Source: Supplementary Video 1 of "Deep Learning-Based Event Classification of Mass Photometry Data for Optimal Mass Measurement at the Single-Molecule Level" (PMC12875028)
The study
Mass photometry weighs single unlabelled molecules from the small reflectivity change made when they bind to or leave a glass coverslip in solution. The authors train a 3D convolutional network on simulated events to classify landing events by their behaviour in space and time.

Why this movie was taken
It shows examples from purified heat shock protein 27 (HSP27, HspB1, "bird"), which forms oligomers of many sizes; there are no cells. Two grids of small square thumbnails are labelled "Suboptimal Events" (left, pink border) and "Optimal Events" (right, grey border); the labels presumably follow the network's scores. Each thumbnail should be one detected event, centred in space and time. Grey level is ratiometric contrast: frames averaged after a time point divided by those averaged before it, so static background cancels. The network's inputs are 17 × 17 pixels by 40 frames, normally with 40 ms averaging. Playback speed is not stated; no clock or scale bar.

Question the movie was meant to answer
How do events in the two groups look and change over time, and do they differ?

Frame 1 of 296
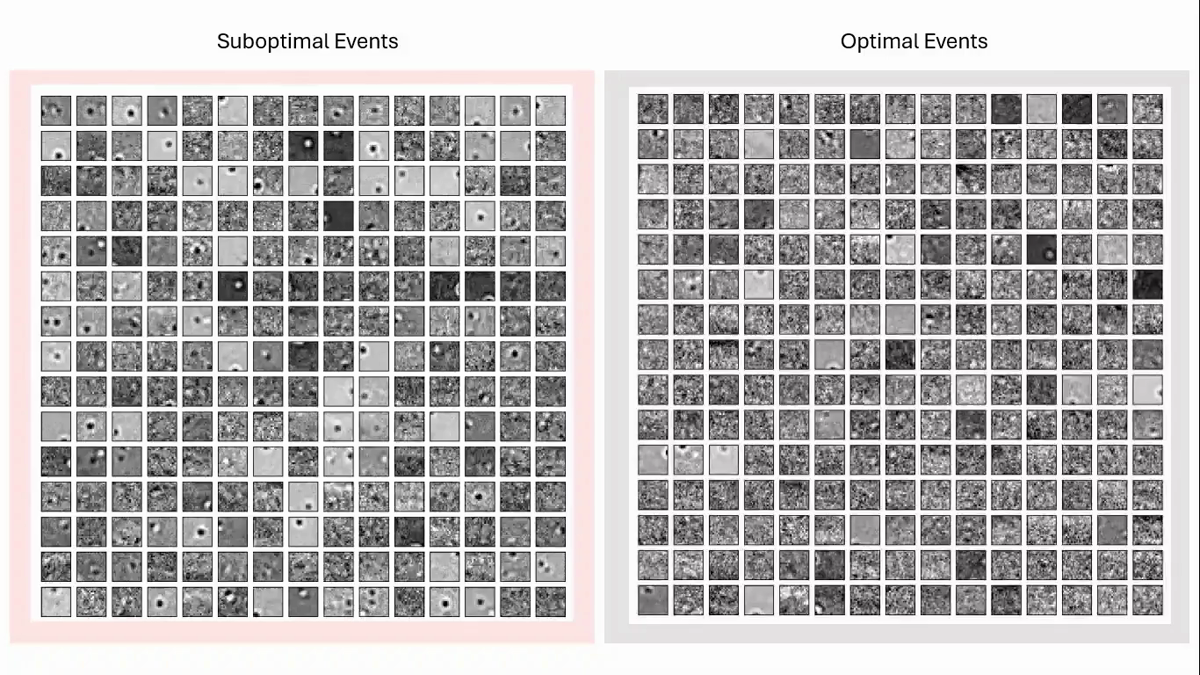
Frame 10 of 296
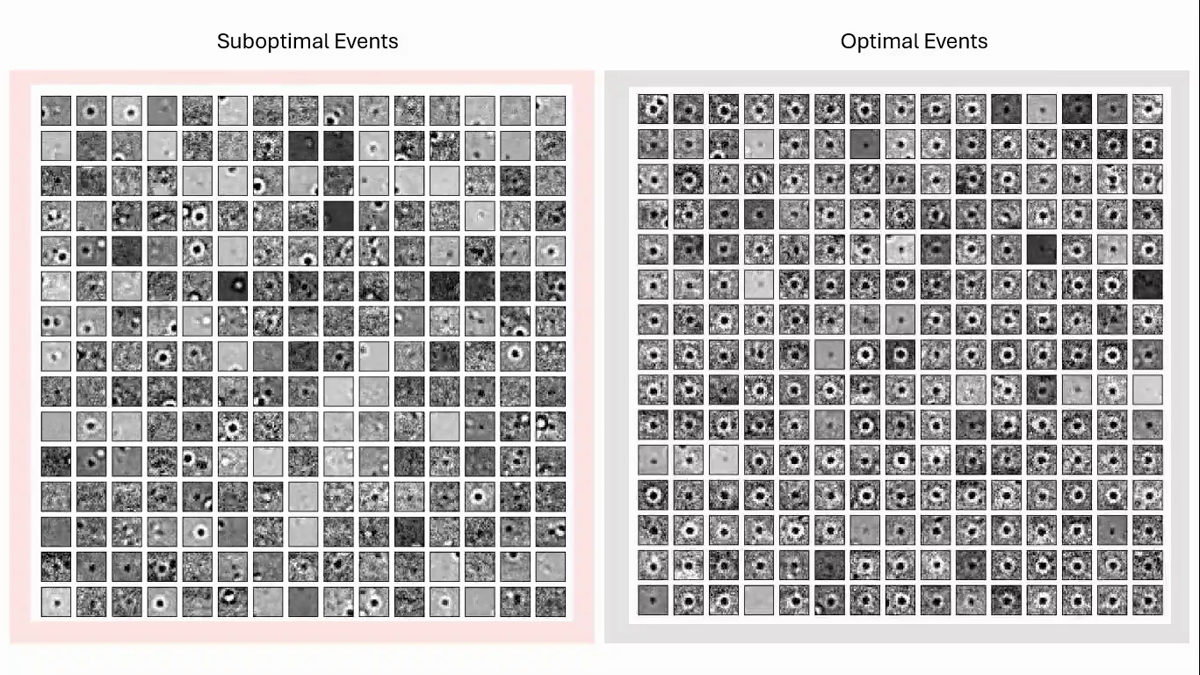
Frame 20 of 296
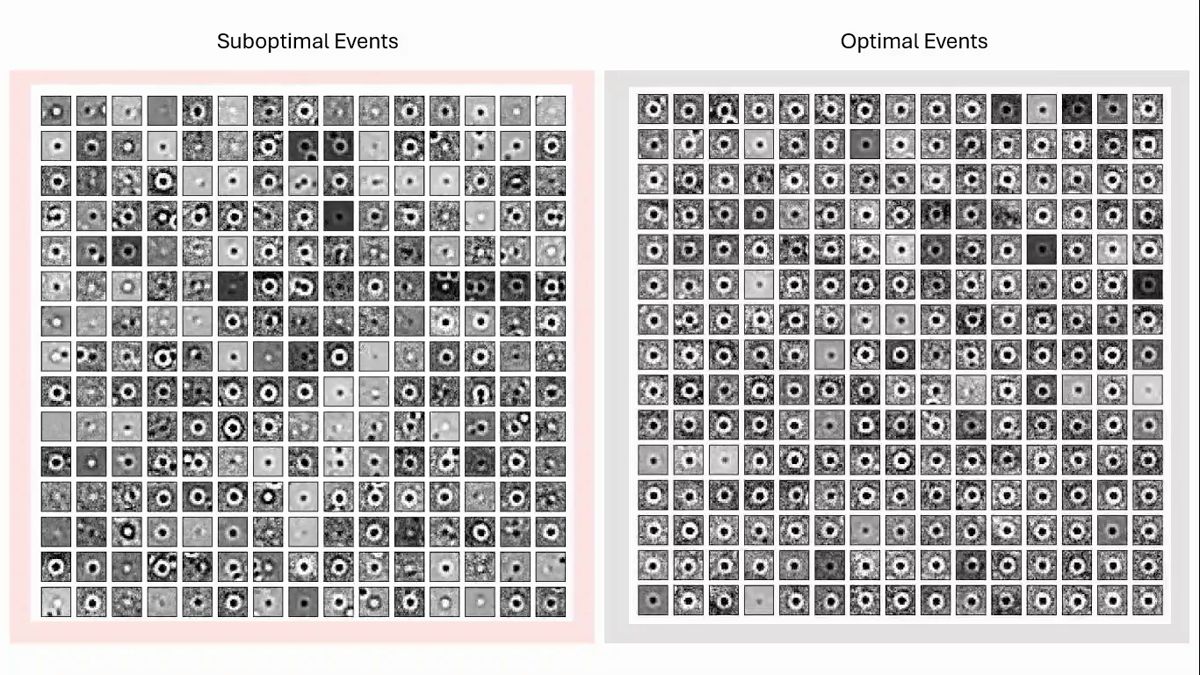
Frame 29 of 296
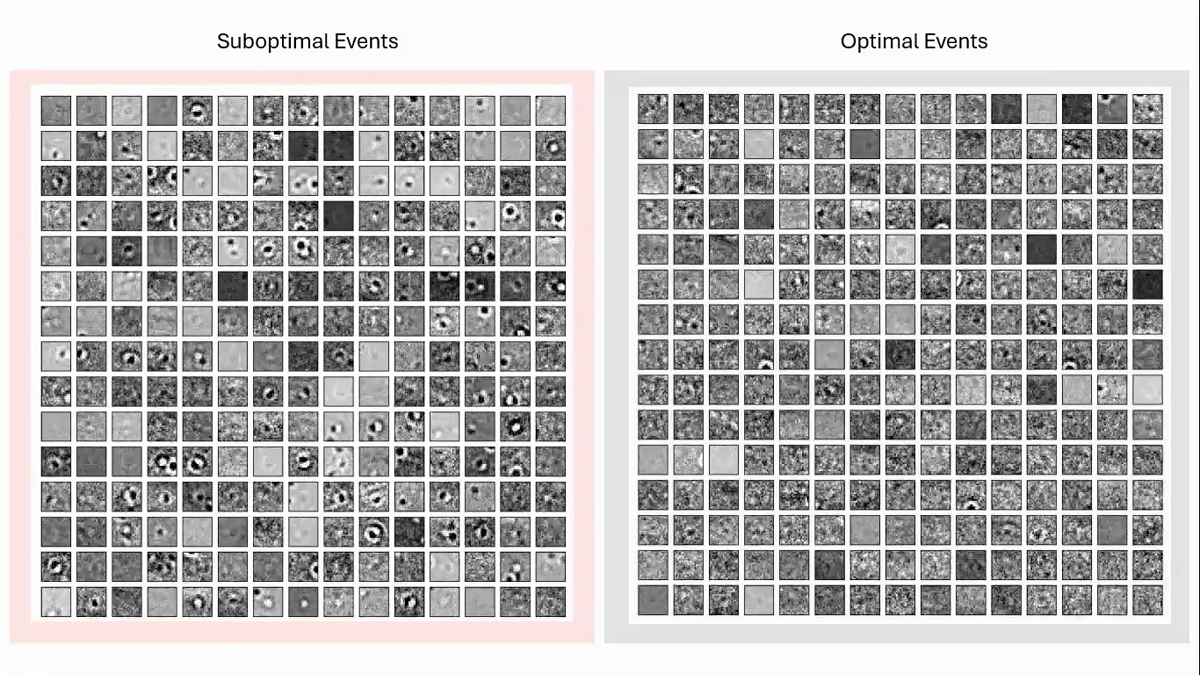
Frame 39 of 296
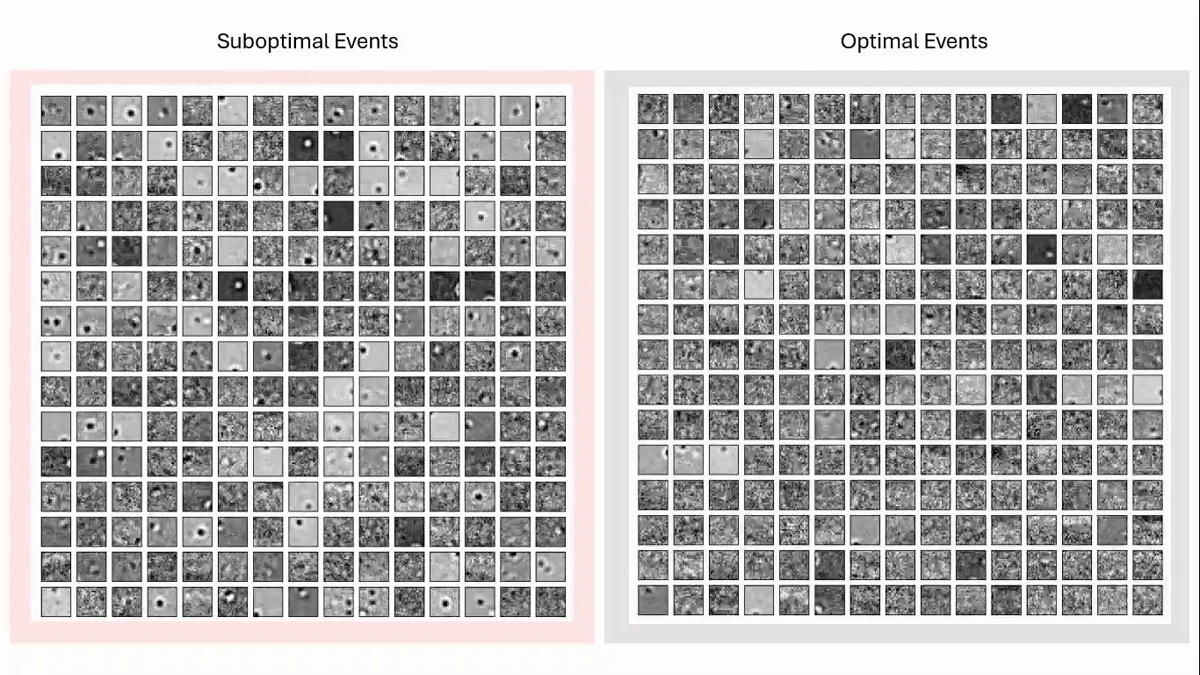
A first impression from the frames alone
Short visits: HSP27 particles land and leave within one clip. Seen: roughly ten or more suboptimal centres go from dark to bright in place, while optimal centres almost never do. Established: landing and departure have opposite polarity in ratiometric imaging. Inference: there is a short-lived binding population which filtering removes. If dwell depends on oligomer size or on exposed binding surface, filtering could bias the reported size distribution.

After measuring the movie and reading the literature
Proteins that touch glass, then quickly leave
At least 20 of 225 rejected HSP27 events (45 by a looser automatic count) look like a molecule landing on the glass and leaving the same spot within about a tenth of a second, a behaviour that the paper itself names, simulates, counts and filters out.

This movie cannot answer the larger question of whether short stays depend on oligomer size. Each thumbnail is scaled separately, so mass is lost, and there is no buffer, coating or crosslinking control. What it can show is whether landing and leaving occur at one place, and they do.

A protein landing on glass appears dark; one leaving appears bright. In 45 of 225 suboptimal thumbnails the centre goes dark and then bright, against 4 in the reverse order and none of 225 optimal ones (labels in a check are inverted). Cutting each panel at its own restarts, every one of six loops gives 37 to 47 suboptimal cases and no optimal case. Since the loops replay one clip, this rules out encoding noise but adds no molecules; the reader's frames 156-180 are a replay. Time order is strong: 25 centred landings turn bright later and 3 were bright before; 20 centred departures were dark before and none turn dark after.

Not all 45 are clean visits. By eye, 20 simply land and leave; 16 have a dark spot beside the bright one, as when a molecule slides away or a neighbour lands; 9 are unclear. Of the 20 with the reader's exact pattern, 11 are clean, 5 displaced and 4 unclear. I claim brief visits for the clean cases only. Bright and dark contrasts did not clearly covary (rho 0.28, p 0.066); clipping to black and white may be why, but the balance test the reader asked for remains unmet. Stays of roughly 55-100 ms are bounded by the averaging window and clip length, and are not a dwell distribution.

The paper already describes this. Unbinders are one of its classes, shown dark then bright in Figs 1F and 2A, simulated with a mean stay of 10 frames, shown to lower apparent mass when brief in Fig S1, and given a share of HSP27 events in Fig 4C. It says HSP27 adheres poorly and cites this video. It also cautions about selection bias while judging it unlikely.

The nearest other work opened, PMC9650645, counts adsorption and desorption of unlabelled proteins and finds LDH tetramers leaving bare glass proportionally less than dimers. So the seen behaviour is ordinary and already reported; a crude mass proxy showed no link with stay but could not have been trusted to find one. Full recordings with calibrated mass are needed for the remaining question.

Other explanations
(1) Sideways movement or a neighbour landing beside the site: SEEN as a displaced dark spot in 16/45 by eye; absent in 20 clean cases. The main rival; it accounts for perhaps a third of the 45 (probability that it explains most of them: 0.15). My automatic test of it flagged 32/45, but the dark ring of the bright spot confounds it, so neither 32 nor its complement is used. (2) Chance pairing of separate molecules or side-lobes: off-centre 0.5-0.75/225 against 37-47/225; centre detection makes that comparison generous, but the order test (25 v 3, 20 v 0) does not depend on it. Probability as main cause 0.05. (3) Loop splice, compression or averaging of loops: same result in every single loop, none in optimal under the same encoding. 0.01. (4) Rebound after every landing from the ratio processing: 0/225 optimal. 0.01.

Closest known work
PMC12875028 (source, opened): same behaviour in the same sample, named, simulated and filtered; lacks measured HSP27 dwell by oligomer mass. PMC9650645 (opened): label-free adsorption and desorption with opposite polarity; on bare glass desorption is rarer than adsorption, with the larger gap for LDH tetramer than dimer. Differs in protein and in counting frequencies; HSP27 not in the passages read. PMC11342371 (one passage opened): reversible binding with residence at or above the averaging window gives a mass photometry signal. Searches on HSP27 with mass photometry or surface desorption listed no matching paper. Nothing seen here is left as new; only the untested dwell-mass question remains.

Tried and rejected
Frames 156-180 as a repeat: same clip. Contrast balance: not testable under clipping, and amplitudes did not clearly covary (rho 0.28, p 0.066). Dwell against signal/noise proxy: no relation, uninformative. Late bright 25 against late dark 19 given a dark centre: no difference (p 0.42); this compares late states, and late dark may be neighbours or second landings (inferred), so I replaced it with the time-order test. Optimal thumbnails: 3/225 bright then dark, 1 late bright, 9 early dark, counted against a perfectly clean control. Automatic displaced-dark search: 32/45, confounded, discarded. Earlier averaging aligned both panels on one clock although their restarts differ; rerun per panel and per loop, with the result unchanged. My earlier estimate of 'a minority' of movers from seven examples was too low; full sorting gives 16/45.

